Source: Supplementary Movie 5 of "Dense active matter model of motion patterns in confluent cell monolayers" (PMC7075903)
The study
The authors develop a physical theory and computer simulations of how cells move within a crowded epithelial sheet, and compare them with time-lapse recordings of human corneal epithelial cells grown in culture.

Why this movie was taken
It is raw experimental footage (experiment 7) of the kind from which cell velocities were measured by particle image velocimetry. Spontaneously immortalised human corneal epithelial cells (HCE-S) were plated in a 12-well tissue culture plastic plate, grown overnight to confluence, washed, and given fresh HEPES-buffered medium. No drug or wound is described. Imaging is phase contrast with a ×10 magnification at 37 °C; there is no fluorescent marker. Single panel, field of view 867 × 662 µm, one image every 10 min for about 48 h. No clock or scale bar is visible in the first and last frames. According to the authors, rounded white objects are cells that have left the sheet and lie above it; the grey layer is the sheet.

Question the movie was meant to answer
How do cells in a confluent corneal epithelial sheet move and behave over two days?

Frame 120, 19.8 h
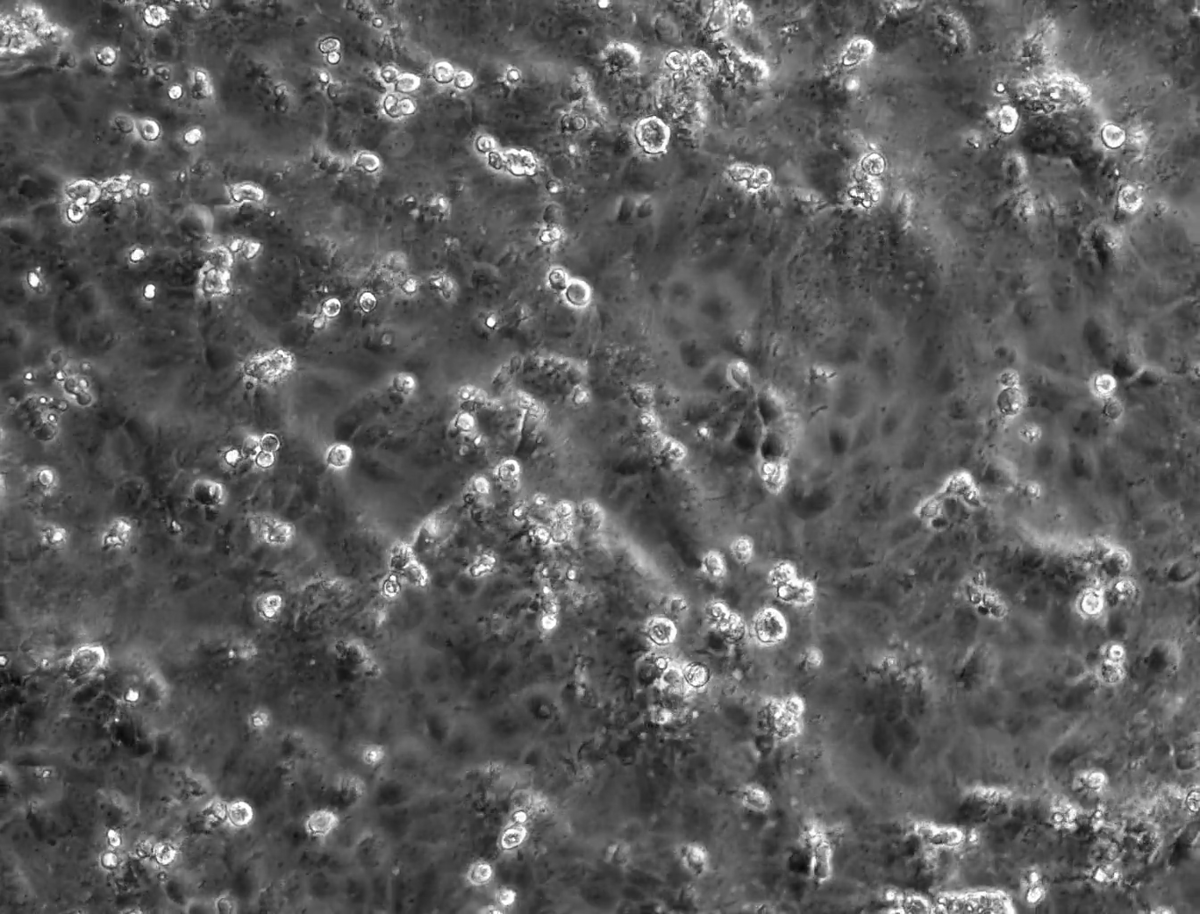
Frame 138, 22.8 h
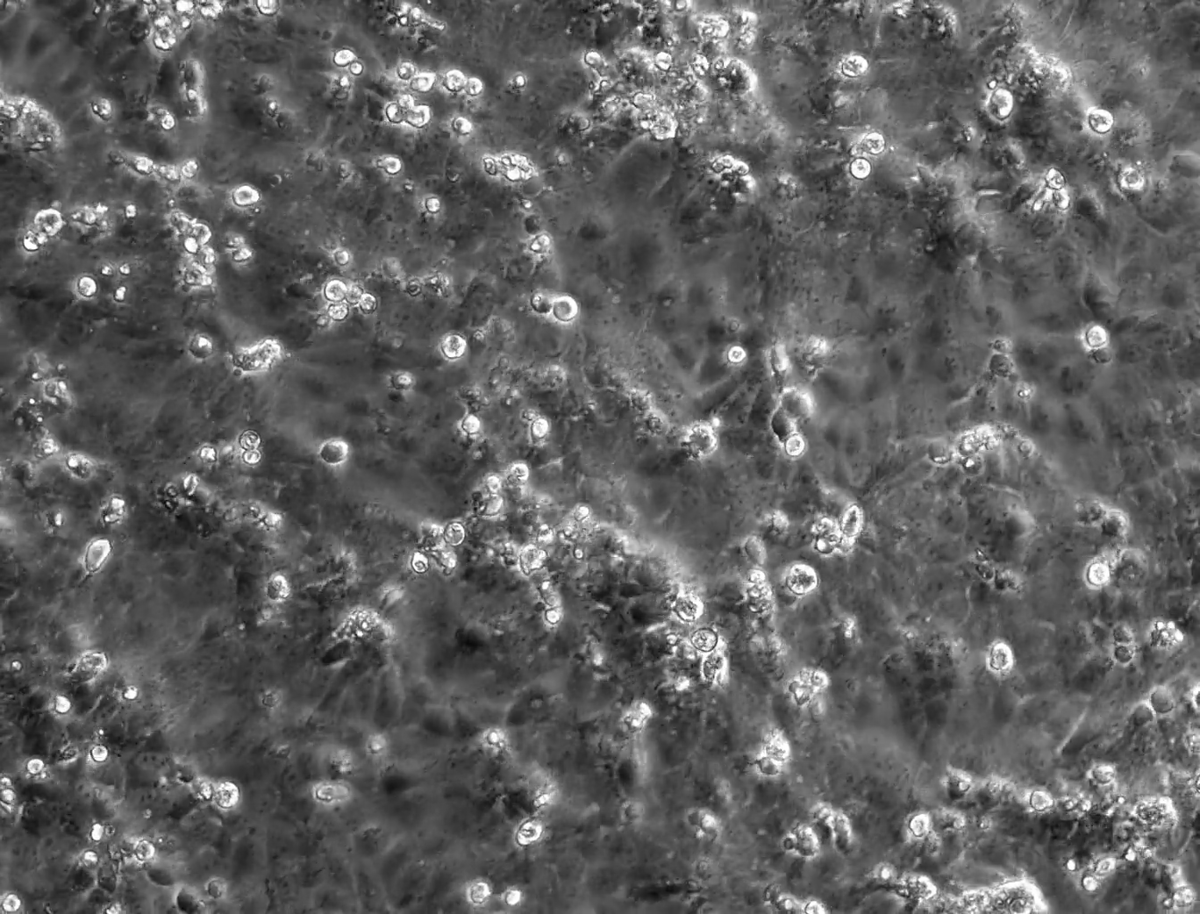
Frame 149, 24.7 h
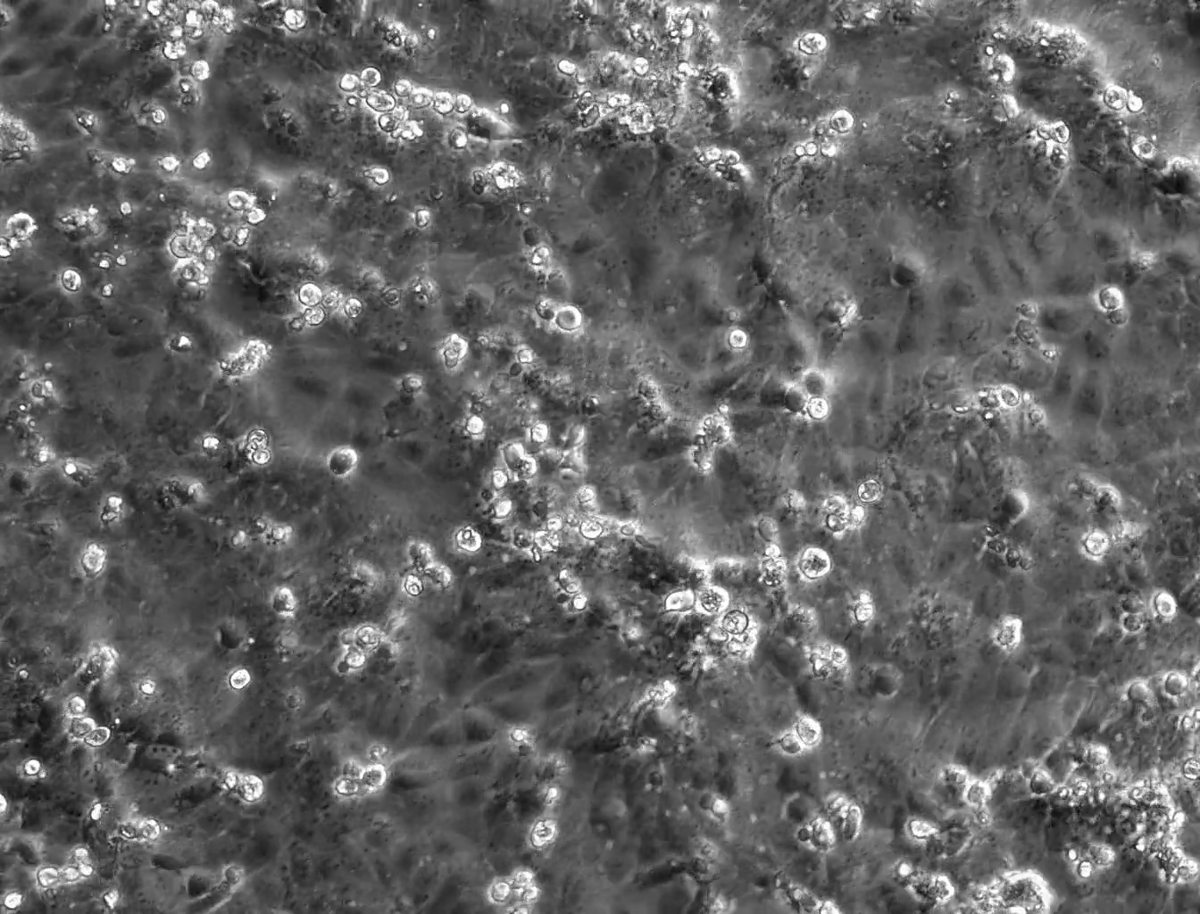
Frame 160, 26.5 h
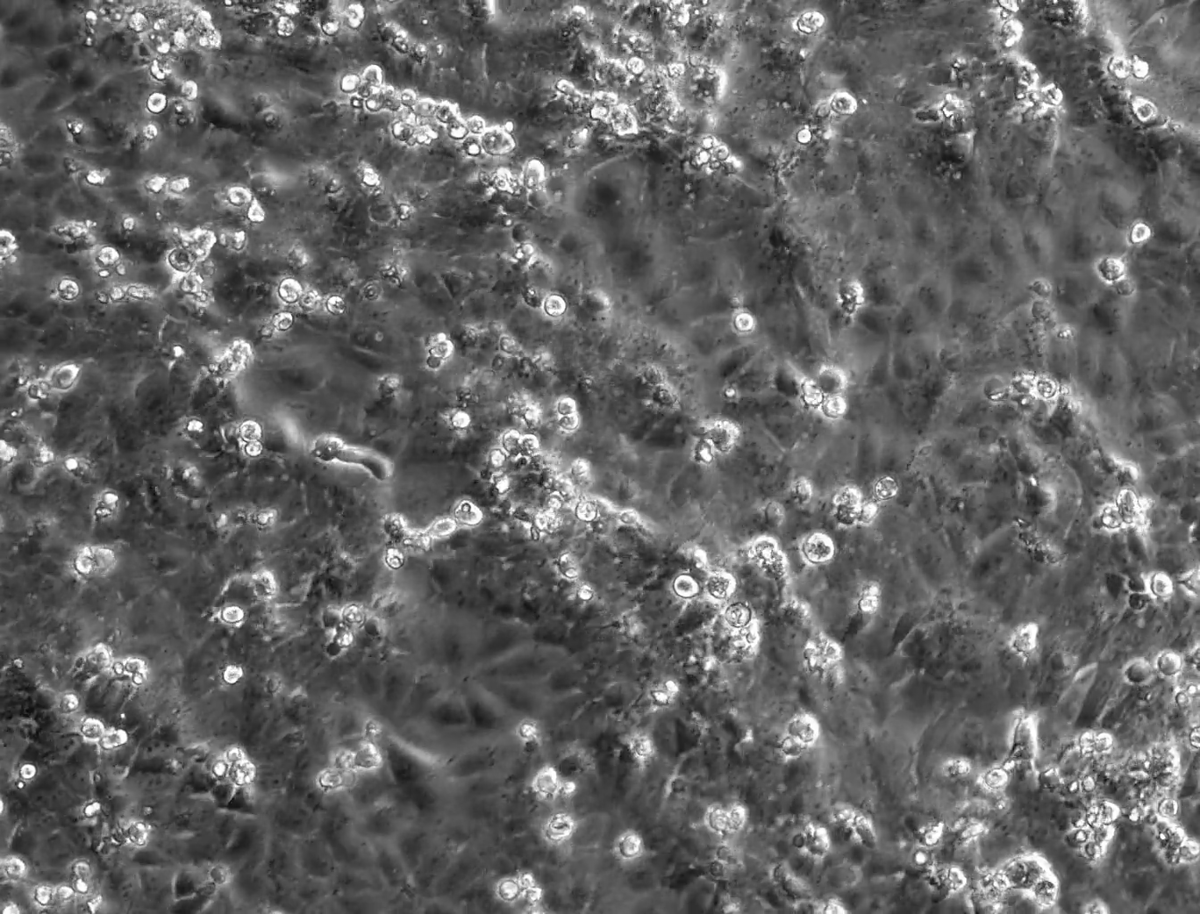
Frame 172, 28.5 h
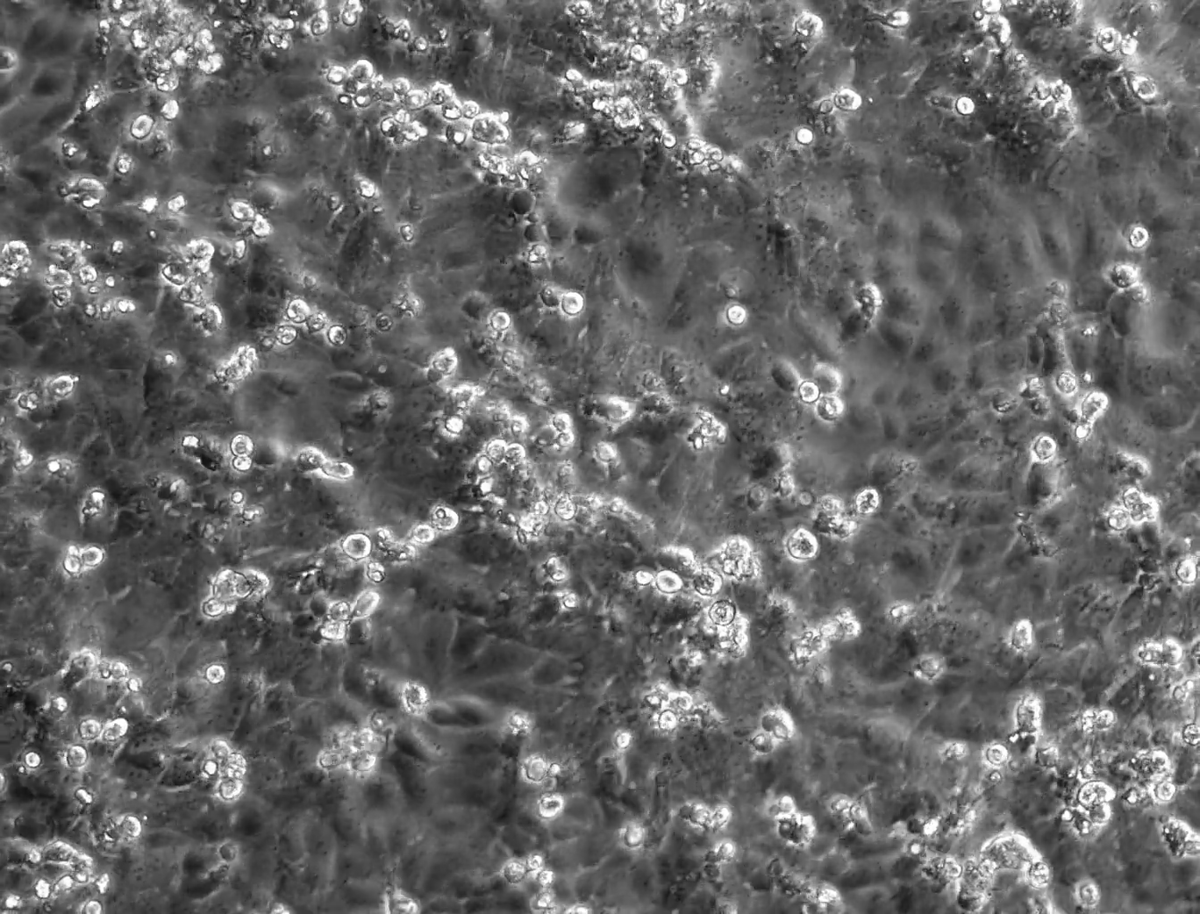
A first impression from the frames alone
Cells seem to rattle around home positions although the sheet moves at several µm/h. Seen: a few distinctive riders can be followed by appearance, including a large round cell with a dark rosette inside from about 17.7 h, a ring-outlined granular cell from about 19.8 h, and a branched tuft from about 26.5 h. By eye their net displacement by 48 h is only roughly 20-35 µm. The summary's net drift of 5-7 µm/h would give over 100 µm if direction persisted. Inference: reversals undo much of the movement, so this part of the sheet may act more like an actively shaken elastic solid than a mixing fluid. The notes stress flow and the absence of jamming; bounded displacement would qualify that. The central mass could also be an unusually pinned node.

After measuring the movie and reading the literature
Crowded cell sheet partly undoes its own motion
In one recording of a crowded corneal cell sheet, motion partly reverses over several hours, so cells spread less than their short-term motion predicts, but most loose cells on top do not return to a fixed home position.

Two distinctive riders in the centre of this corneal sheet, a rosette cell and a ring-outlined cell, finish about 20 µm from where they were 28-30 h earlier, after excursions beyond 50 µm. So far the first reader is right. The third named object, a granular tuft, was not measured.

These riders are not typical. Of 141 candidates tracked over the whole field by a second, flow-independent method, 79 passed a there-and-back test over 23 h. Their median net displacement was 39 µm; 31 of 79 stayed within 35 µm. Only 10 of 79 finished less than half as far out as they had been. Most therefore have no visible home. The centre is simply the quietest zone, with half the net displacement of the rest at the same speed.

A weaker form of the idea does hold in this one recording. The sheet moves at 11 µm/h and forgets most of its direction within an hour, so a plain random walk would already stay fairly close. Against that fair comparison, spreading at 24 h is still only about 0.7 of expected, and velocities turn slightly negative after 4-8 h. Simulated random fields passed through the same analysis rarely or never gave so large a deficit at 12-28 h. The deficit appears in 10 of 12 blocks of the field, or 9 of 12 from an earlier start; the others spread freely or more. A cruder shuffle test was mostly not beaten, and whether spreading levels off depends on the start frame.

Whether neighbours stay neighbours in the layer cannot be settled. The flow method smooths over individual cells, and layer tracks could not be verified over many hours. Next to riders, layer and riders do move together.

Seen: partial reversal and reduced spreading. Inferred: that elastic pull-back causes it. Repolarisation of crawling cells would look similar, and nothing here perturbs stiffness or adhesion.

The authors draw this mechanism in Fig. 1a and build their theory on it. They integrated flow into trajectories but stopped before 10 h, reporting a fast-decaying scattering function; that decay needs only motion of about a cell size and is compatible with ours. Anticorrelated creep without caging is already published for much denser MDCK. What is left is a modest, single-field extension to longer times in corneal cells. Nuclear tracking in replicate fields would decide it.

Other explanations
1. Plain persistent random walk, no later reversal. For: correlation falls to 0.28 by 0.5 h and crosses zero near 3 h, which accounts for most of the small net displacement; a cruder 3 h block-shuffle null is beaten only at 30 h (44.9 against a lower limit of 46.5 µm) and for net displacement (39.9 against 41.1), and not at 4, 8, 12 or 20 h; 2-3 of 12 blocks are at or above prediction. Against: the simulated null, which however assumes stationary Gaussian motion and a 100 µm correlation length. About 15%.
2. Pinned or quiet centre. For: central net about half of elsewhere. Against: same speed, 52 µm excursions. Likely contributor to what the first reader saw (about 50%), but not the field-wide deficit.
3. Riders moving apart from the sheet. Against: next to riders, layer and rider flow agree (r = 0.975; 1 h slip 1.1 against 8.1 µm/h), although both were refined from one joint flow and only rider-adjacent zones were tested. About 10%.
4. Tracking artefact. Against: checks. For: 54 of 141 riders failed; unguided template matching at 20 h gave 97 µm RMS with 7% agreement, about what chance matches in the search box would give; layer-only tracks beyond some hours are unverified. About 5% for riders, 20% for layer.
5. Non-elastic reversal, such as cells repolarising after contact, or flows limited by the well. Not separable here; about 30% as the cause.

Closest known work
Nearest opened: PMC13127560 (selected passages). Dense MDCK, nuclear tracking to 1625 min: subdiffusive creep with directionally anticorrelated steps and no cage plateau. Same: anti-persistence without clear caging. Differs: about 9400 cells/mm2, RMS about 4.5 µm, memory gone by about 200 min; here RMS near 45 µm and reversal at 4-8 h in a moving sheet.
PMC7075903 (source, opened): same movie, elastic active theory, integrated PIV under 10 h; no long-lag displacement.
PMC7283219 (opened, selected passages): human corneal epithelial sheets, variable and transient jamming over days; no displacement reversal in the passages read.
PMC6131553 (abstract only): millimetre-scale keratinocyte migration, the opposite regime.
Left as new: only the 4-28 h spreading deficit and its size in this one corneal recording.

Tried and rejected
Homing to fixed positions: 10 of 79 riders. Plateau: depends on start frame. Layer neighbour retention: below method resolution. No cage plateau: cage-relative RMS rises 3.1, 7.7, 12.9 µm at 1, 8, 30 h, but tracking noise also grows with lag, so not decisive. Regular 12 h oscillation: intervals include zero. Unguided long-lag matching: uninformative from about 8 h. Random-spot crops: by eye only about 5 of 14 bright-spot rows hold one rider nearly throughout, and most layer rows lack identifiable texture; replaced by a check. Camera jump: only the first two frame pairs, left out of the trajectories. Slower first 8 h (6.2-6.5 µm/h) makes the record non-stationary. Checks returned nothing; repeated in smaller form as 27, 43 and 44.

